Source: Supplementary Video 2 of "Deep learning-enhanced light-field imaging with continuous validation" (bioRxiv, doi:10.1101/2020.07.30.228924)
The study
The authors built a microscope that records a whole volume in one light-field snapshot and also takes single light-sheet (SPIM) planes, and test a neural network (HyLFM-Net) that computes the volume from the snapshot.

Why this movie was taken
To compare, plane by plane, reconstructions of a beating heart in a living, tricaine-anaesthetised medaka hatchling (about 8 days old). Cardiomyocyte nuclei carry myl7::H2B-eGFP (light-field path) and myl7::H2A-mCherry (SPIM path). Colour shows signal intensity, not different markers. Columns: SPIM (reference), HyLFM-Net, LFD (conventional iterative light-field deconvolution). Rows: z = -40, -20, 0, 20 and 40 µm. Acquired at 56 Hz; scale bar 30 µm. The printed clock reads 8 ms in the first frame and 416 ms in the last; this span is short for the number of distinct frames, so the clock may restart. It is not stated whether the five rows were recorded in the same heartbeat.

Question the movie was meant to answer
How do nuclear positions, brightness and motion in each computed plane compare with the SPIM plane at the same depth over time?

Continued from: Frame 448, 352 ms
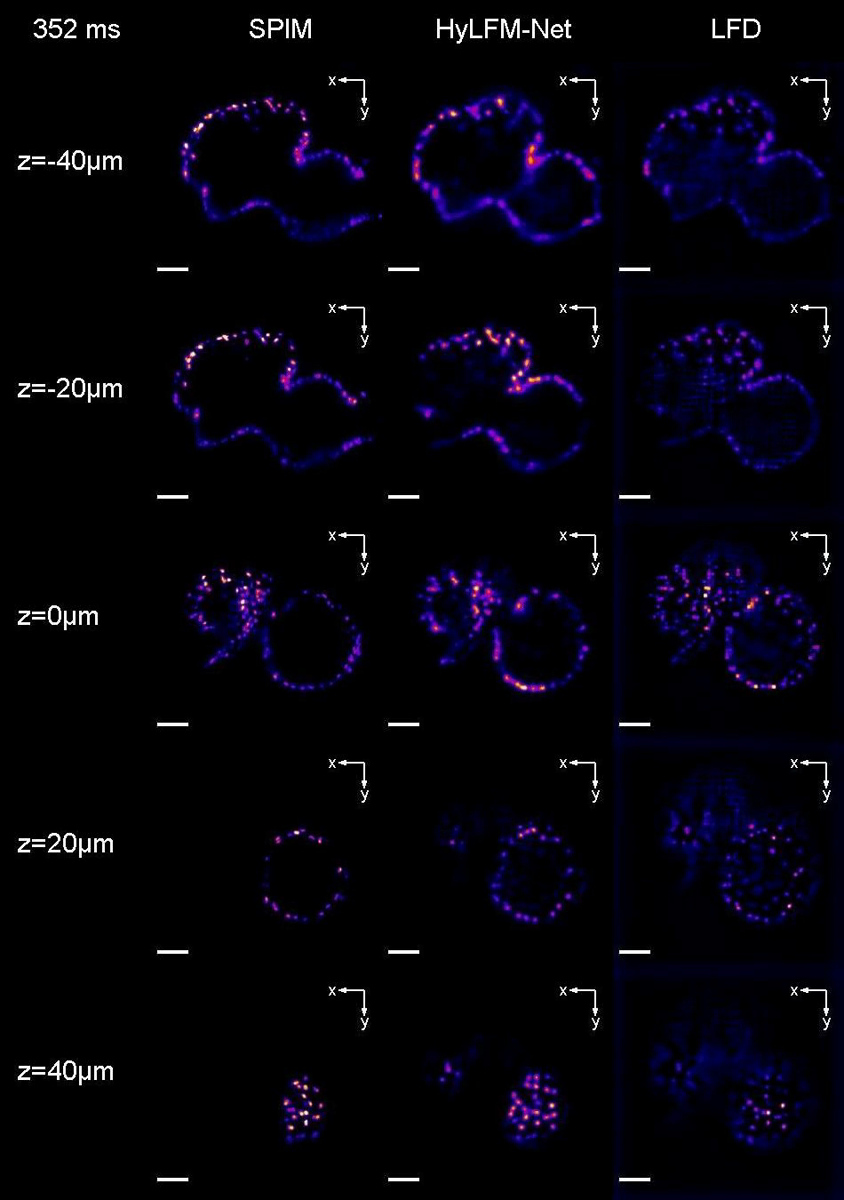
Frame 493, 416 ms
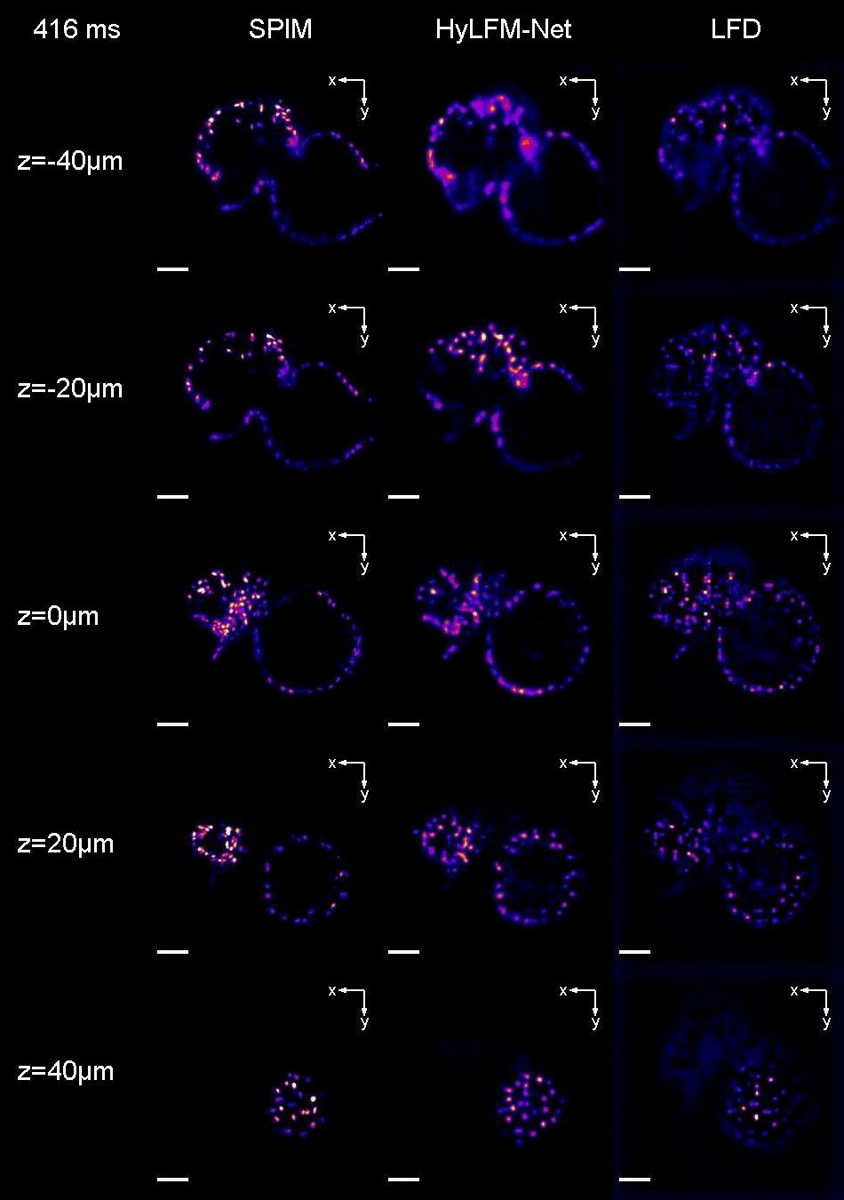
The second slow-replay beat's atrial contraction hands over to ventricular ejection, with the canal again leading. At -40 and -20 µm the atrium stays flat through 368 ms as upper-lip nuclei gather, then stack deep into the opening by 384 ms beside a still-broad ventricle. The fastest ventricular shortening comes from 392 to 416 ms, when the lower lip rises, the gap beside the tail widens and the atrium rounds up, again about 160 ms after the previous beat.

At 0 µm ventricular nuclei are packed by 384 ms; by 416 ms a lumen is reopening, but nuclei on the canal side remain crowded. This modestly supports late relaxation of canal muscle. At 20 µm the ventricle grows from a compact patch at 384 ms into a ring by 416 ms beside a barely narrower atrium, so relaxation starts filling.

HyLFM-Net preserves this order and loses its extra 40 µm nuclei by 384 ms. It still blurs the contracting ventricle at -40 µm and crowds its lumen at -20 and 20 µm, so it follows timing better than fine wall detail.

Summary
The two-chambered heart moves blood by alternating contraction: the atrium fills a relaxing ventricle, then the canal and ventricle contract while the atrium refills. The myl7 reporters show only cardiomyocyte nuclei, so blood flow, valves and electrical activity are inferred.

In the -40 and -20 µm planes, the ventricle first spreads beside a large atrium (1256–1280 ms). The atrial wave starts at the probable inlet, whose walls narrow from about 42 to 24 µm at -40 µm (1448 ms); the atrium then flattens and the canal opens wide (1160, 1304 and 1472 ms). Next the upper canal lip extends inward (1328 ms), and the ventricle shortens quickly (1352 and 1520 ms). The slow replay repeats the same images, with contracted ventricles at 112 and 416 ms.

The recording holds about ten beats without a visible miss, each lasting 19.8 acquisitions (about 159 clock ms). At 56 Hz that is about 355 ms, or 170 beats per minute, close to the 163 reported for unanaesthetised medaka embryos at 28 °C (PMC7005164). Taken literally, the clock would give about 375, so it probably understates real time. The 0 µm plane runs ahead of the upper planes and the 20 µm plane behind them, yet the 40 µm plane is nearly in step with them, so the rows probably come from different heartbeats.

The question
The movie answers this largely. HyLFM-Net follows the rhythm, event order and most wall positions, including ventricular entry at 20 µm (112, 416 ms), with no lag of a whole acquisition in any row. Correlating the displayed images with SPIM gives averages of 0.70 to 0.84 for HyLFM-Net and 0.59 to 0.74 for LFD; HyLFM-Net is higher at every depth, and weakest at -20 µm.

Its errors depend on phase and depth. It blurs the contracted ventricle at -40 µm and crowds its lumen at 20 µm (112, 416 ms). When the ventricle is full in the upper rows (1136, 1448 ms), it closes the atrial inlet at -40 µm, keeps the atrium too round at -20 µm and adds nuclei at 40 µm. At 0 µm it over-brightens the lower atrial wall.

LFD also follows the beat, but is dimmer in the upper planes, leaves speckle inside lumens, and spreads ventricular haze through the 20 and 40 µm planes at all phases. Display scaling and untracked nuclei limit any comparison of brightness or single-nucleus motion.

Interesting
1. The canal lips approach each other one or two acquisitions before the ventricle shortens, but stay roughly 30 µm apart in these planes, so unlabelled valve tissue would have to complete any seal. The upper-lip nuclei stay clumped into ventricular expansion (312–336 ms in the replay). The lip also rides on the atrial wall, so I am moderately sure of the early narrowing and less sure that it is active, or that the canal relaxes late. Calcium or voltage imaging with nuclear tracking could separate active contraction from passive stretch.

2. The ventricle regains about two thirds of its wall excursion before the body of the atrium shortens (136–160 ms in the replay), suggesting substantial early filling by relaxation. The inlet narrows during the later part of this expansion. I am fairly confident of the order, but volume is unmeasured and tricaine could alter it. Phase-aligned whole-chamber volumes and blood-cell tracking, across tricaine doses, would test it.

3. A gap beside the tail opens with each contraction at -40 and -20 µm but is widest with the ventricle full at 0 µm. It may be an outflow opening carried through depth by the beat, or wall leaving each plane. Some nuclei also lie inside the contracted ventricle's upper wall (112, 416 ms) and may belong to trabeculae. All of this is tentative. Membrane and endocardial markers in phase-matched, closely spaced planes would distinguish ridges, oblique wall and a true opening.

